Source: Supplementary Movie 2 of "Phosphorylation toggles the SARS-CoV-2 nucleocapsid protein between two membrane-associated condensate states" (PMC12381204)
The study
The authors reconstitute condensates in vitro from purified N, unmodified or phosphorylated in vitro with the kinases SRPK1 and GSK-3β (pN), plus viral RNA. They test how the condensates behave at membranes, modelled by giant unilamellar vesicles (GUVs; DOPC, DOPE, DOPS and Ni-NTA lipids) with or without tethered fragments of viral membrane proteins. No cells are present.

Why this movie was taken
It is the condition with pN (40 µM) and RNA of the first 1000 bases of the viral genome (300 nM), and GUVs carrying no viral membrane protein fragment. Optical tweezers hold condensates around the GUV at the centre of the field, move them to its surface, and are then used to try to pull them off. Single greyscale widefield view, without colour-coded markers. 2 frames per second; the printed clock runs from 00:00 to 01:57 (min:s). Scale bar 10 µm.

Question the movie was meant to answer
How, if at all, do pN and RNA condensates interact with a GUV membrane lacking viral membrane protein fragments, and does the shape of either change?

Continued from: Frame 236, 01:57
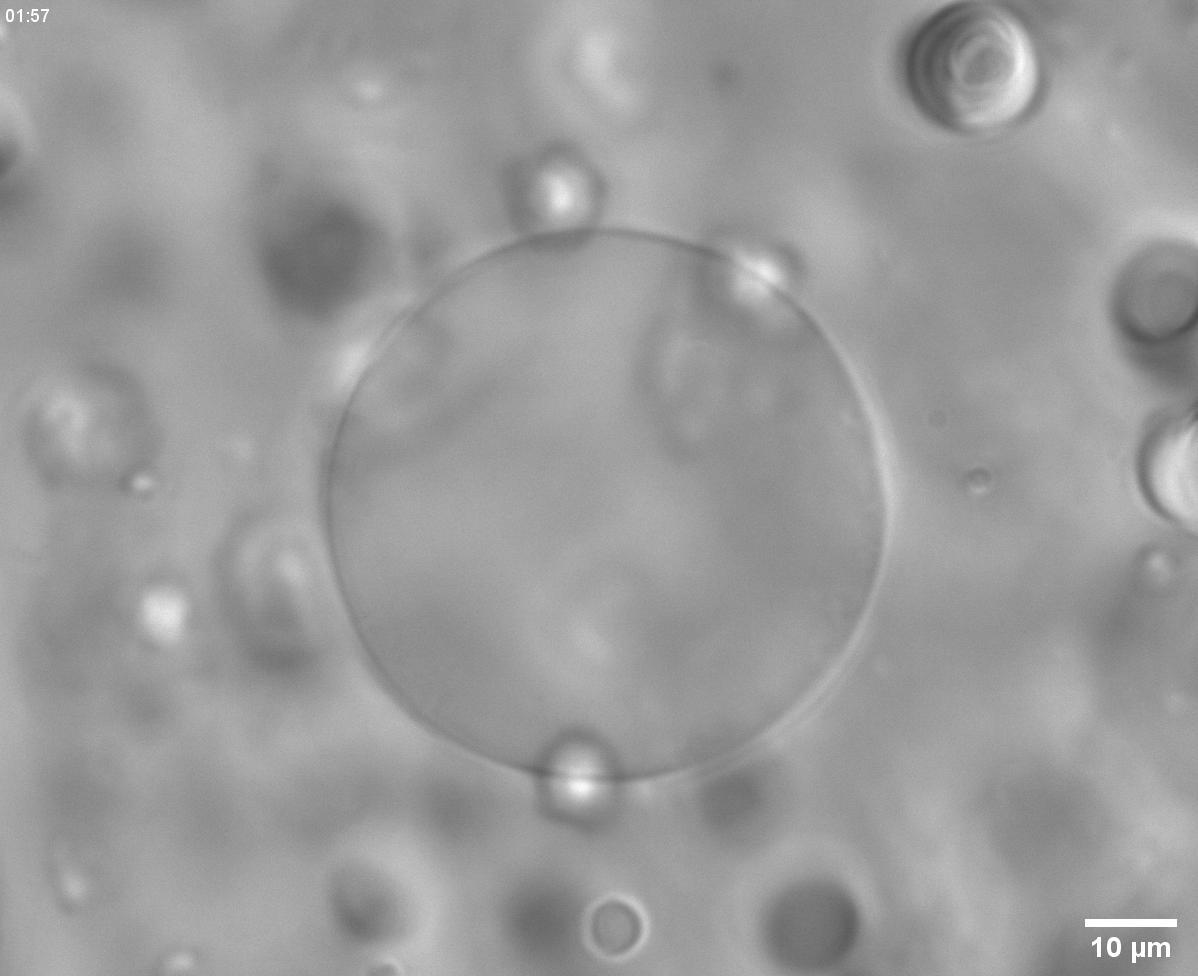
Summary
PN and RNA form condensates through multivalent contacts; here optical tweezers press them against a bilayer with no viral protein to recruit them. From 00:08 to 00:45 trapped condensates repeatedly touch the GUV and come away round, without visible tethers, while the whole vesicle slides a few micrometres with each push. Pushes at 00:47 and 01:01–01:05 also make it flatten and apparently dent around the droplet, but the membrane recovers when the load ends.

Fast withdrawals stretch the vesicle, to about 66 by 59 µm at 00:58 and 69 by 58 µm near 01:07, with a blunt cone toward the droplet. Release follows by 01:08. The cone keeps advancing briefly, with a dark defocused body trailing between it and the droplet, so suction in the wake and weak sticking are both possible. The GUV is nearly circular again by 01:11. A smaller droplet then draws out milder tapers, to about 64 by 59 µm, on five releases between 01:19 and 01:34. Further droplets are released through 01:51, and the vesicle ends round at 01:57. Untrapped condensates mostly seem to sink past the membrane, staying round. The GUV therefore behaves as a soft, reversible envelope that these condensates do not visibly wet.

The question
Without viral membrane protein fragments, pN and RNA condensates show no stable adhesion, wetting or engulfment, and neither partner is lastingly reshaped. The movie answers this clearly for contacts of several seconds. Separations at 00:14, 00:34, 00:45, 00:58, 01:08, 01:20 and 01:51 support it, as does the round vesicle at 01:57. The GUV does change shape temporarily, at 00:47, 00:58, 01:05–01:09 and 01:19–01:34, but trap load and flow can explain this. In the companion movie with an Nsp3 fragment on the GUV, pN condensates flatten into caps along the membrane, so this kind of assay can reveal wetting; no such caps form here.

Weak, brief sticking is only partly answered: the stretches could include it, and widefield projection hides the contact line. This movie alone cannot show that viral fragments change the outcome.

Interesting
1. The GUV recovers most of its shape within about 1 s of the strongest stretch and is round about 2 s after it (01:09–01:11). Very low tension would explain this, making the absence of wrapping more telling, since a slack membrane is easy to bend. Fairly sure of slack. What draws out the cones is unsettled: the facing membrane flattens before contact at 01:00, which favours flow, but a faint smudge travels back with the retracting tip after 01:09, which could be residue. Flicker spectroscopy or micropipette aspiration would measure tension; inert beads moved identically would isolate flow, and labelled pN would show residue.

2. Trapped bodies enlarge yet keep crescents or rings (00:34, 01:57), and untrapped lobed pairs take seconds to round up (00:06–00:14 and 00:25–00:28). Slow fusion could mean viscous or partly gelled condensates, but overlap in depth and defocus are equally plausible. Low confidence. Dual-trap fusion with two differently labelled droplets, plus FRAP, would decide.

3. Untrapped condensates linger at the rim. One keeps its place there while the vesicle moves some 15 µm during 01:06–01:09, before a droplet at the same site is taken off at 01:19; another has a pointed contact side at 01:36 but is left behind by 01:47. Weak, lipid-dependent attraction is possible; sedimentation over the curve and entrainment are likelier. Confocal side views and residence times across salt, DOPS and Ni-NTA content would test this.

